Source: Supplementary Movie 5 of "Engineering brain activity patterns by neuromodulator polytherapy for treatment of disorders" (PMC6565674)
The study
The authors use light-sheet imaging of neuronal calcium across the brains of zebrafish larvae to compare scn1lab mutants, a model of the human epilepsy Dravet syndrome, with their siblings, and to test drugs and drug pairs.

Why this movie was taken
It is the first of two sibling control examples, to set beside two movies of homozygous mutants. The larva (5 days old, wild-type or heterozygous for the s552 mutation) expresses the calcium sensor GCaMP5G in all neurons. It is held in agarose, neither anaesthetised nor paralysed. One z-plane of the brain is shown in a single panel. In the paper's matching figure, colour marks supervoxels (roughly single cells) with a significant fluorescence change (∆F/F); the movie probably uses the same scheme over a grey fluorescence image. The colour bar at top right has no numbers. The movie starts at the light stimulus: two 500 ms white light pulses, 1 s apart. Whole-brain imaging ran at 20 Hz, but the movie's frame interval is not stated. There is no clock or scale bar.

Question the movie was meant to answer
Does neuronal calcium activity in a sibling control change after the light pulses, and if so where, when and for how long?

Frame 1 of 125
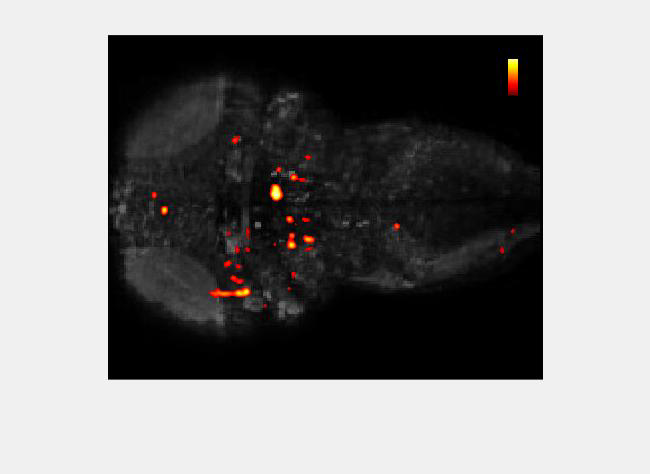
The brain of a 5-day-old zebrafish larva lies between and behind its eyes: forebrain between them, midbrain just behind, then hindbrain tapering toward the spinal cord. When these neurons fire, voltage-gated channels admit calcium, GCaMP5G binds it and brightens; the sensor rises and decays more slowly than the spikes, so it reports bursts of firing rather than single spikes. Normally, light excites retinal ganglion cells, whose axons cross to the opposite optic tectum and pretectum, and from there activity can reach hindbrain motor circuits. Inhibitory neurons keep such excitation brief and local. The *scn1lab* gene encodes a Nav1.1-like sodium channel; in mammals, Nav1.1 loss particularly weakens inhibitory interneurons. This sibling keeps at least one working copy, so the flashes test how a brain without the homozygous mutation recruits and then ends a response.

At stimulus onset, activity is sparse. Small, separate groups of neurons show marked calcium changes, mostly in the probable midbrain and more on one side, with one strong focus near the midline. The forebrain and hindbrain have only a few active spots. This is probably ongoing spontaneous firing, although an early light response cannot be excluded without a pre-flash frame. The straight streak beside one eye may be a light-sheet or motion effect, not neurons.

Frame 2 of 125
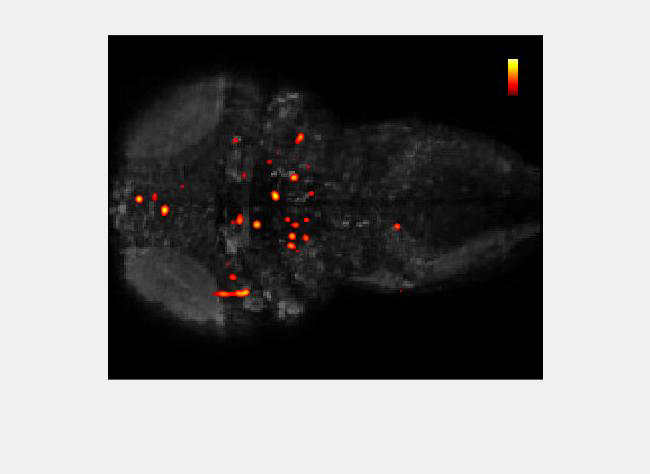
The brain is still in a sparse, patchy state, with no concerted response to the light. Different small groups of neurons trade places while the total active area stays small. The strongest midbrain focus near the midline has shrunk and dimmed, as expected when firing eases, pumps clear calcium and GCaMP5G releases it. Several weaker groups behind one eye have also dropped out. Meanwhile, a new focus appears close to the midline, another in the opposite lateral midbrain, probably tectum, and another at the front of the forebrain, so the earlier bias to one side has lessened.

Other foci keep their positions, including a forebrain pair, a midbrain cluster and a lone hindbrain spot, suggesting that the same cells still hold raised calcium. The hindbrain recruits no new group. This scattered turnover fits independent spontaneous firing better than a visual volley, which would probably engage both tecta more broadly, although a single step could also reflect threshold flicker.

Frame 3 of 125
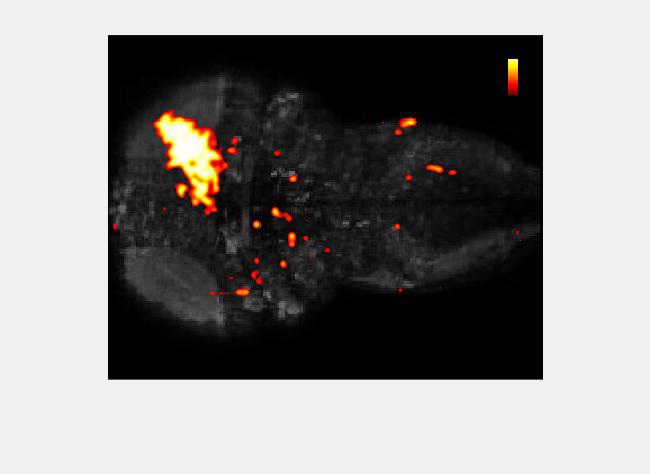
The larva now shows its first large, abrupt change, but on one side only and not in the usual central visual targets. A saturated patch runs from inside one eye toward the midline, across the adjacent back edge of the forebrain. Retinal neurons firing to the flash, with spread into neighbouring forebrain, could produce this. However, such an intense, continuous patch crossing the eye's border within one frame interval, with no match in the other eye, could equally be flash light scattered through the eye, or an eye movement, since the fish is not paralysed.

The midbrain remains patchy: some foci persist, others switch, and neither tectum lights up broadly, so a volley from eye to tectum is not evident. The strong forebrain pair has gone quiet. Several small groups appear in the hindbrain on the same side as the patch, possibly early motor or arousal recruitment, but they are too few to separate from spontaneous firing yet.

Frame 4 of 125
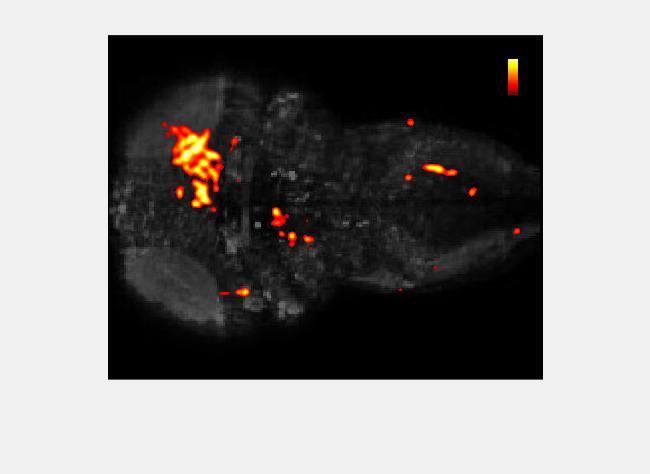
The one-sided burst is already subsiding and has not spread into the rest of the brain. The patch keeps its position but loses its saturated core and breaks into islands. It retreats most at its outer edge within the eye, while parts near the eye–forebrain border stay strong. If neurons produced it, their firing has probably eased, with pumps clearing calcium and GCaMP5G releasing it at different rates from cell to cell. This graded, uneven decline makes flash light scattered through the eye less likely, since scatter should end with the pulse, but an eye movement relaxing back could look similar.

No tectal volley follows. Scattered lateral midbrain groups on the opposite side fall quiet, while a compact cluster near the midline persists and slightly enlarges. In the hindbrain, an elongated group on the patch's side stays active and one small focus appears behind it, but others weaken or vanish, so broad motor recruitment is not evident.

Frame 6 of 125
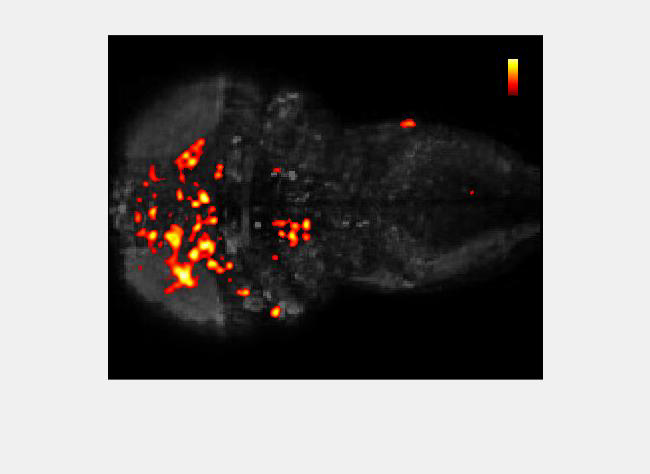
The forebrain response changes from one-sided to bilateral, with its weight now on the opposite side. The original patch first breaks up while its part nearest the midline stays strong. Then, in one abrupt step, many separate foci appear across both halves of the forebrain, the largest reaching into the second eye. This corrects my view that the burst was simply subsiding without spreading.

Excitation may have crossed through forebrain commissures, or a second volley, perhaps from the second pulse, may have recruited the other side independently; without frame times I cannot tell. The scattered, roughly cell-sized foci favour neurons over scattered light alone, but the largest patch again crosses an eye border, so eye movement could still contribute there.

The midbrain cluster near the midline persists with shifting members, and neither tectum fires broadly. The elongated hindbrain group falls silent, weakening the case for sustained motor recruitment.

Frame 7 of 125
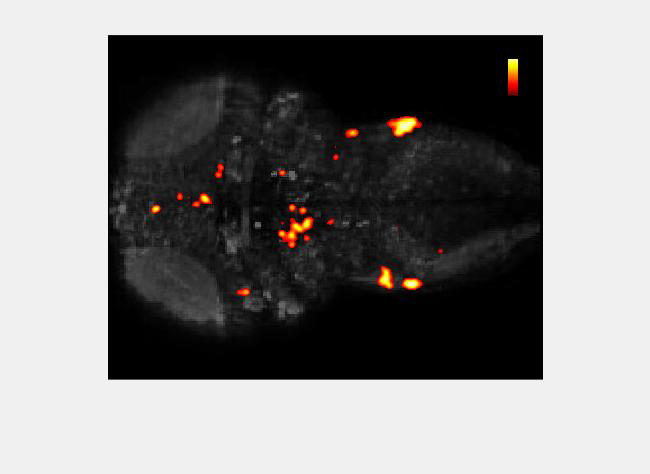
The forebrain's bilateral activity ends almost at once. Nearly all foci vanish from both halves and from the eye borders, leaving a few near the midline and a persistent pair at the forebrain's back edge. Inhibition may have stopped the firing, but GCaMP5G normally fades over hundreds of milliseconds. Such a synchronous loss therefore needs either widely spaced frames or a contribution from tissue or eye movement. I earlier took the cell-sized foci as favouring neurons, but supervoxels would give any signal that grain.

The hindbrain now shows strong, roughly paired activity along both outer margins; one side's focus was already present and enlarges. These could be lateral sensory or cranial ganglion neurons, perhaps engaged by a movement. Because they lie at the tissue edge in an unparalysed larva, though, a small body shift could also produce them.

The midbrain cluster near the midline stays active, its members changing slightly, which suggests sustained local firing independent of the forebrain episode. Neither tectum responds broadly.

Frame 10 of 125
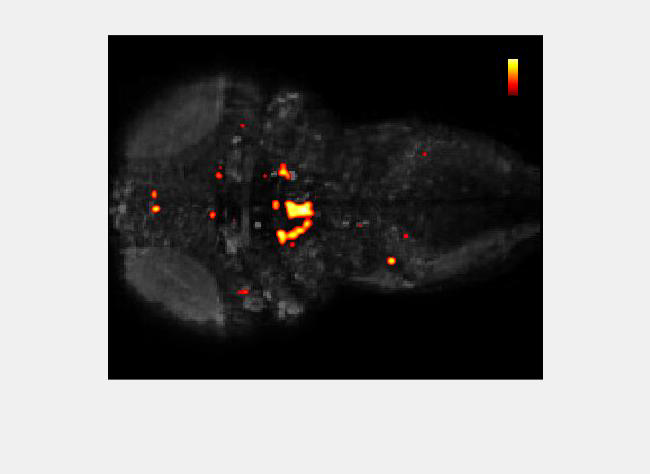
A midbrain population beside the midline is building its calcium step by step, the first change here that looks like progressive neuronal recruitment. Separate foci in the persistent cluster join into a curved band along its rear and outer side, while the part nearest the midline fills in and saturates. Sustained firing probably brings calcium in faster than pumps clear it, with neighbours joining through shared input or local excitation. The curve suggests a cell layer along the ventricle, possibly periventricular tectal or tegmental neurons, but one plane cannot identify them. A smaller group across the midline also grows, so the response is bilateral but lopsided. This could be a delayed light response or spontaneous assembly firing; dim baseline tissue or slow drift could exaggerate ∆F/F.

The hindbrain margins fall nearly silent in one step, strengthening a body shift over ganglion firing as the cause of that flare. The forebrain stays sparse, and the lateral tecta remain largely quiet, so excitation is still confined.

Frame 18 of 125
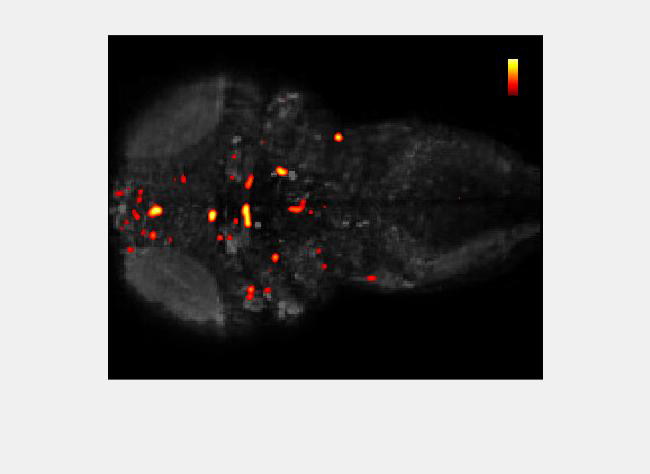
The midbrain assembly disengages gradually while two small forebrain groups beside the midline hold their calcium high. The assembly's curved outer band breaks into separate groups and disappears before the core beside the midline shrinks and dims to a weak remnant. The later-filled core thus outlasts its neighbours, as expected if firing eases at different times and pumps then clear calcium. This multi-frame decline looks more like GCaMP5G decay than the earlier one-step losses, supporting a real neuronal episode, though drift relaxing back remains possible. The group across the midline persists. The forebrain groups, one toward the front and one at the back edge, stay lit at fixed sites in every frame of the interval, so they probably mark a few neurons firing steadily.

Late in the interval, weak foci appear from the outer rim of one eye back into the adjacent midbrain. Most then vanish or shift as others appear across the front of the forebrain, probably the olfactory bulbs and telencephalon, and an elongated focus arises at the forebrain–midbrain border. Wider forebrain recruitment is possible, but the involvement of the eye rim suggests a small movement. A lone focus near the lateral midbrain–hindbrain border appears midway, almost drops out once and returns; the rest of the hindbrain shows only brief foci, and neither tectum fires broadly.

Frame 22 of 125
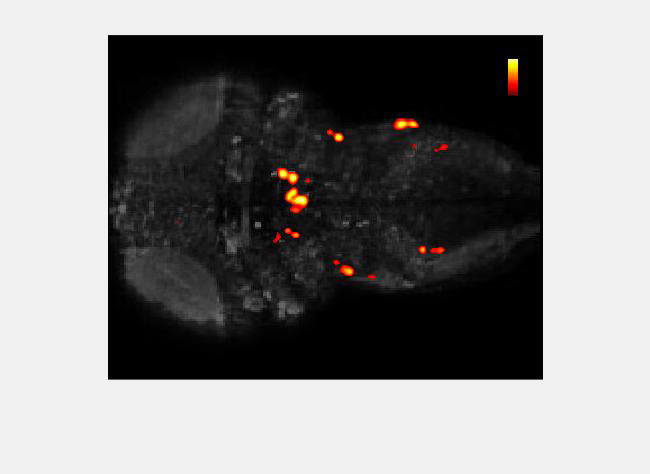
The midbrain assembly near the midline strengthens again while recruitment extends toward the hindbrain. Its weak core builds over successive frames into a saturated cluster, the group to one side gains a neighbour, and a small trio appears on the other side and largely persists. Renewed strengthening at nearly the same sites, with a gradual rise, suggests a local circuit whose firing waxes and wanes, probably through shared input or recurrent excitation; the earlier decline was a dip, since the core never went silent. Slow drift could still contribute.

The scattered foci across the front of the forebrain vanish, return at many of the same places, then disappear again within a few frames. That synchronous flicker favours small movements or threshold crossing over genuine recruitment. The two lasting forebrain foci near the midline behave differently: they stay lit through the flicker, then fade to nothing over the last two frames, as GCaMP5G would once firing eases.

The lone focus at the lateral midbrain–hindbrain border now has a partner on the opposite side, built up over two frames, and roughly paired foci appear farther back in the hindbrain. Bilateral motor or sensory neurons may be engaging, but the strongest rear focus lies at the tissue edge, where body movement could mimic firing. Neither tectum fires broadly.

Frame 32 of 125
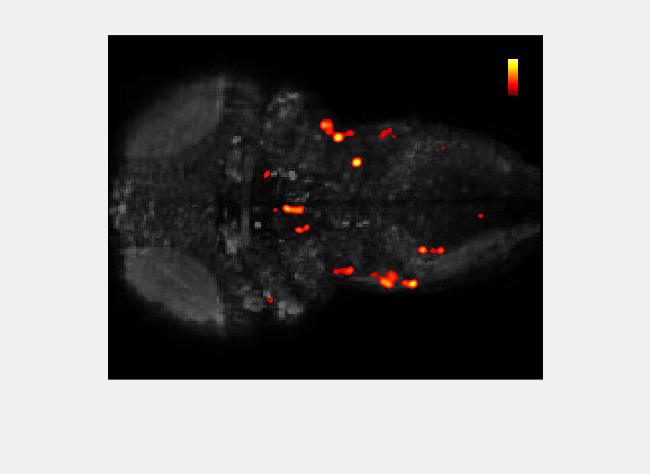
The midbrain assembly winds down again while one hindbrain site becomes steadily active. The group to one side shrinks over successive frames to a faint remnant, and the core narrows to a short band at the midline that then dims. The midline part again outlasts its neighbours, as in the first decline, which fits a stable circuit whose inner cells fire longest. Slow drift remains an alternative.

A compact focus inside the hindbrain, away from the tissue edge, appears midway, brightens and then holds, making it the best candidate here for sustained hindbrain firing, possibly a reticulospinal or other premotor neuron.

The foci at the midbrain–hindbrain border and hindbrain margins instead vanish, return and vanish, then flare strongly on both sides, often at the same sites. This weakens my earlier reading of progressive recruitment there: small body movements, or neurons active during brief movement attempts, fit better. The forebrain shows only a few fleeting midline foci, and neither tectum fires broadly.

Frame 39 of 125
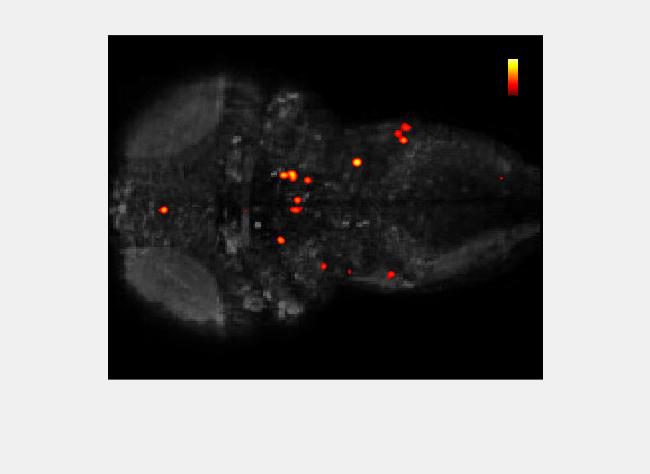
The brain settles into sparse, local firing, with a few sites holding calcium high while their surroundings stay quiet. The flare along the hindbrain margins vanishes in one step, and only brief foci return there later, which again fits small movements better than neuronal decay. The focus inside the hindbrain stays bright throughout that loss, so it does not depend on whatever drove the margins. It is probably a tonically firing neuron, though a supervoxel with a very dim baseline could also hold a high ∆F/F.

A lone focus arises near the forebrain midline, beside the front site that was lit until about frame 20, holds for several frames and then dims slightly. This small part of the forebrain has thus sustained activity twice, while the rest of it only flickered. At the hindbrain–spinal cord end, a small group brightens briefly and fades stepwise, as GCaMP5G decay would.

The midbrain assembly does not fully switch off: a short midline remnant persists, while active sites to one side change from frame to frame. Excitation stays confined, and neither tectum fires broadly.

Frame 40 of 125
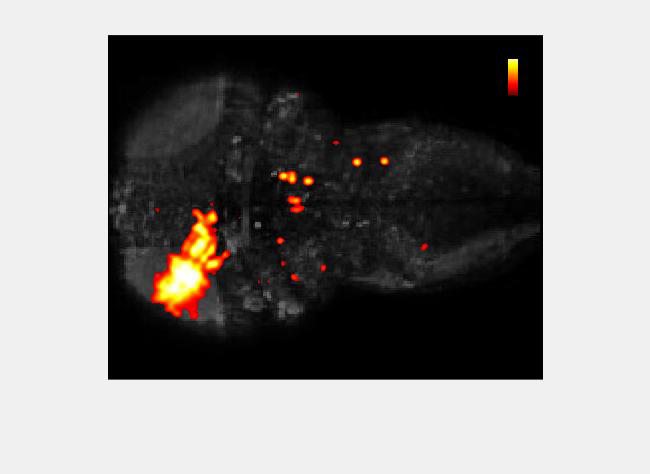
A second large one-sided burst erupts in a single step, now on the other side. It runs from inside the eye that stayed quiet at frame 3, across its border into the back of the forebrain, over much of the ground that the opposite half of the frame 6 activity covered. Retinal and forebrain neurons could be firing again, perhaps to the second pulse, but the frame interval is unknown, and light that probably reached both eyes does not readily explain why each eye lights up in turn. A reflex or spontaneous eye movement is at least as likely, because such a large continuous area saturates at once; the grey anatomy is a still image and cannot show whether the eye or head moved. Retinal axons drive the opposite tectum, yet that side gains no broad response; the few weak new midbrain foci lie on the same side as the patch.

The forebrain midline focus nearly vanishes in this step, weakening my case for sustained firing there. The midbrain groups strengthen slightly. The tonic hindbrain focus persists, joined by a strong partner just behind it on the same side, possibly another premotor neuron, while the marginal trio disappears.

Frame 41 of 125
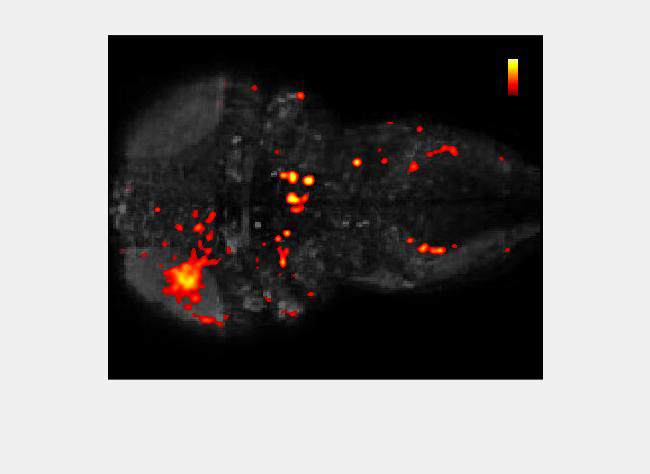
The one-sided burst collapses within one frame interval, while weaker activity appears at several distant sites. The eye part dims but keeps a strong core, whereas the forebrain part breaks into small, weak foci. In the first burst, from the opposite eye, the parts near the eye–forebrain border outlasted the outer eye, so the two bursts do not share a fixed order of decay, as a stereotyped retina-to-forebrain response might. A new strip along the eye's outer rim, with foci at both head edges, favours eye or head movement, though GCaMP5G decay may contribute.

Weak, roughly paired bands light up in the hindbrain. They slant inside the tissue, at sites that held paired foci around frames 22–23, rather than along the outer margins that flared at frames 7 and 32, so premotor neurons are a better candidate than an edge effect. A movement attempt could link them to the eye: in larvae partly held in agarose, about 60% of turning attempts began within a second after a saccade to the same side (PMC5608914).

The midbrain core strengthens in place, and an elongated group appears on the patch's side. This is modest local recruitment, not a volley to the opposite tectum. The tonic hindbrain focus holds; its partner fades sharply, so I no longer count it as sustained premotor firing.

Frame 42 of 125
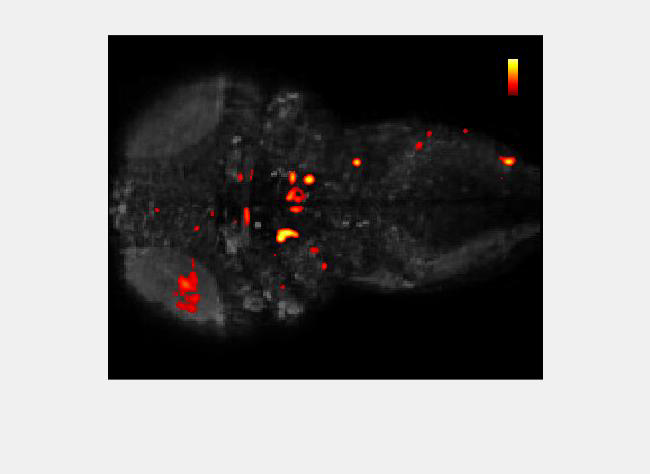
The midbrain's activity shifts in balance across the midline as the eye-side burst dies away. On the burst's side, two small foci join into a saturated crescent, while the core nearer the midline dims and hollows into a ring; one neighbour beyond it stays bright. Shared input or a commissural connection could strengthen one group as firing eases in the other, but a single step could also come from a slight tissue shift. The crescent is on the wrong side for a crossed volley from that eye to the tectum, and the elongated group beside it has gone, so I no longer count that group as recruited.

The eye keeps only a weak, broken remnant and the forebrain foci nearly vanish. This decline over successive frames fits GCaMP5G decay or an eye relaxing back. The weak inner hindbrain bands almost vanish in one step, too fast to count as a sustained bout and keeping movement open as their cause, as a bright focus appears at one edge near the spinal cord. The tonic hindbrain focus holds through it all.

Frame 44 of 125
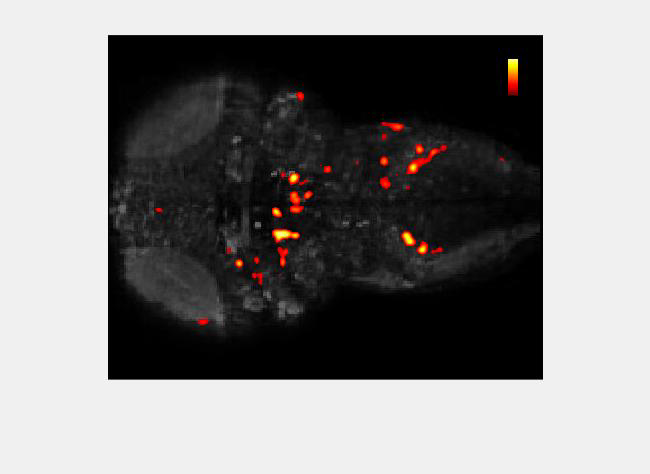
The hindbrain switches back to a bilateral pattern. The oblique bands that showed weakly at frame 41 return after two steps of near silence, larger and at the same sites on both sides of the midline, as rough mirror images that diverge toward the spinal cord, with extra foci ahead of them on one side. Paired motor or premotor neurons may be firing together, perhaps in a swimming attempt. Their symmetry, their position partly inside the tissue and the return to the same sites favour neurons more than the earlier edge flares did, but a repeated body shift along the ventricle or hindbrain borders could look the same.

The inner hindbrain focus fades over two steps to a trace, as GCaMP5G would once firing eases, so it marked a long bout rather than the tonic firing I proposed.

The midbrain assembly persists on both sides, gaining a focus near the midline. Its ring fills then weakens while the crescent shrinks then regrows, so the shift I described was fluctuation. The eye and forebrain signals almost disappear, and neither tectum fires broadly.

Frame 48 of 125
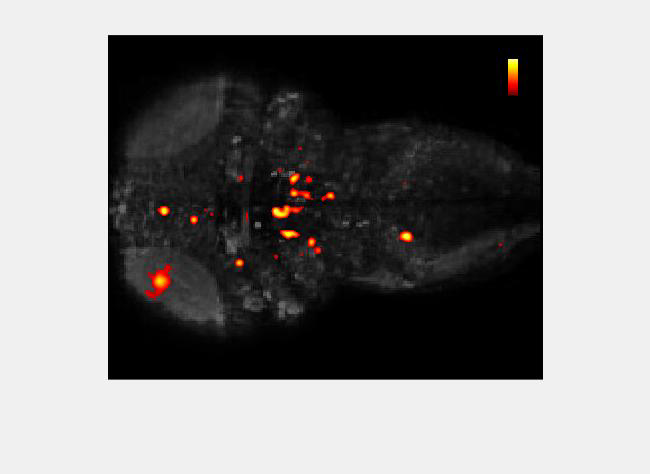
The hindbrain holds its bilateral pattern for several frames, then drops most of it. The oblique bands keep their positions, unlike the brief edge flares that come and go beside them, which strengthens the case for a sustained bout in paired motor or premotor neurons. One band weakens first; then it and the rear part of its partner vanish in one step, while the partner's front focus stays bright. A common body shift relaxing could explain the sudden loss, but not easily this lone survivor, so neurons and movement may both contribute.

The midbrain assembly meanwhile stays engaged. Its midline focus grows into a saturated crescent and persists, while a group to one side almost fades out and then returns, suggesting a stable core with fluctuating partners.

At the end, a compact patch appears within one eye, together with forebrain midline foci. Retinal firing or eye movement could cause it; no broad tectal response accompanies it.

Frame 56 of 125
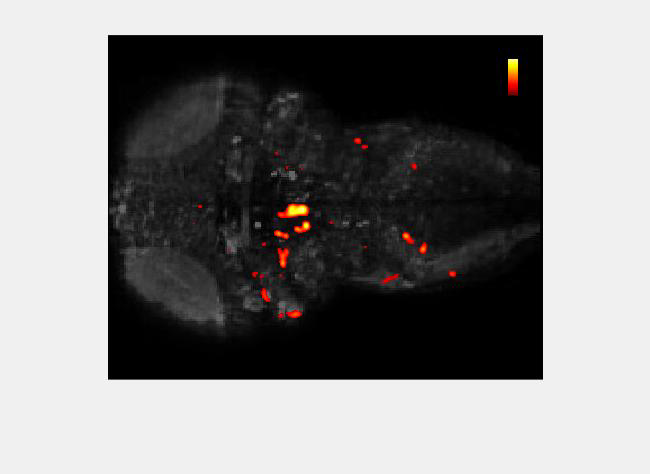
The midbrain assembly first contracts to its midline core, then re-engages toward one side. The core never switches off. Its saturated part passes from front to rear members within a few frames and then holds, as if neighbouring cells relay firing within one circuit. Its partners across the midline disappear. Groups on the other side first nearly vanish, then regrow, and by the end patchy foci reach the outer midbrain. Shared input or local excitation could be recruiting neurons outward, perhaps into tectum, but this is not a broad tectal volley. The outermost foci lie at the tissue edge and appear as hindbrain margin foci return, so a small movement could contribute.

The eye patch vanishes in one step, without a matching midbrain rise, favouring eye movement over a retinal volley. The surviving inner hindbrain focus instead dims gradually, consistent with GCaMP5G decay after firing eases. A lone focus between that eye and the midbrain holds for several frames, then goes silent.

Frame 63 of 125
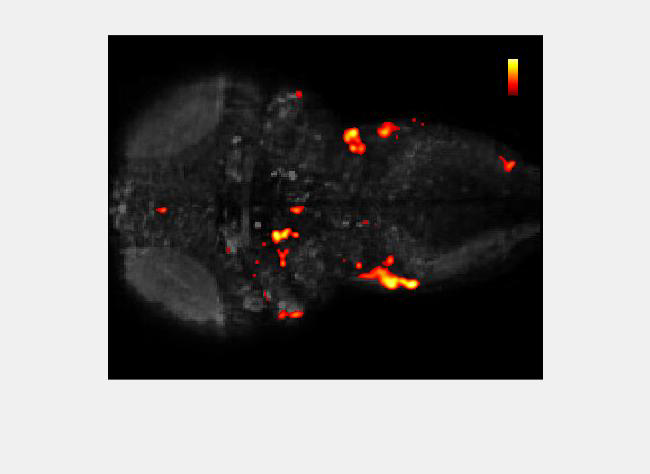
The midbrain assembly shifts its strongest firing from the midline core to neighbouring cells on one side. The core shrinks and dims over successive frames, as GCaMP5G would while firing eases. Beside it, separate foci join into a saturated band, which later shortens. A partner across the midline appears, brightens and then goes silent. Shared input or local excitation could redistribute activity this way, so the midline cells do not always outlast their neighbours, as I suggested earlier. The outer midbrain foci vanish at once, then come back on and off at some of the same sites, including the one at the tissue edge. The return to fixed sites suggests particular cells rather than noise, but the all-at-once losses still fit small movements, and most of the outer midbrain stays quiet.

The hindbrain's oblique, mirror-image bands re-form over about two steps at their earlier sites, then disappear in one. This build-up fits paired premotor neurons firing again, but the synchronous loss, with one outer margin flaring and fading beside them, still points partly to movement. Finally, strong patches erupt along both hindbrain margins in one step, farther forward and outward than those bands; their edge position again favours a body shift, perhaps during a swimming attempt.

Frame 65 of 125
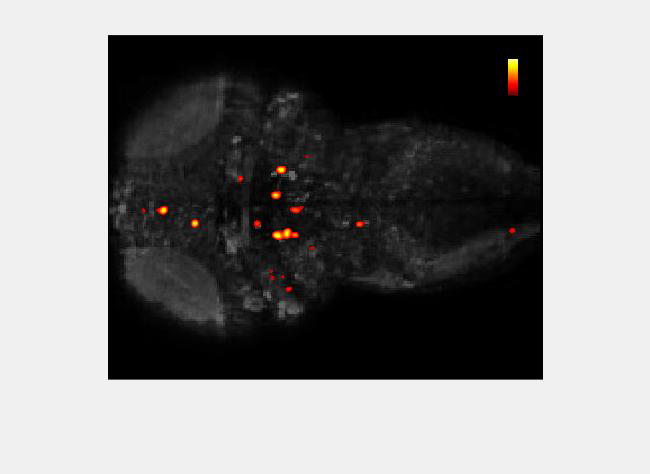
The brain returns to confined midbrain firing as the hindbrain margin flare ends. Both marginal patches collapse to a small focus on each side in one step, and those foci are gone by the next. The midbrain band barely changes during that collapse, so its neurons do not depend on whatever drove the margins. The abrupt loss again favours a brief body shift, although motor-related firing could accompany it.

Within the midbrain, activity becomes more balanced across the midline. The band stays strong but separates into adjoining foci, and its lateral neighbour shrinks, then falls silent. Across the midline, weak foci give way to two strong compact ones, perhaps through shared or commissural input; their changing positions make a single recruited group uncertain.

A small group near the hindbrain midline persists and strengthens slightly, making it a better candidate for neuronal firing than the margins. A forebrain midline focus nearly vanishes, then returns strongly with a partner, too briefly to show sustained recruitment. Neither tectum fires broadly.

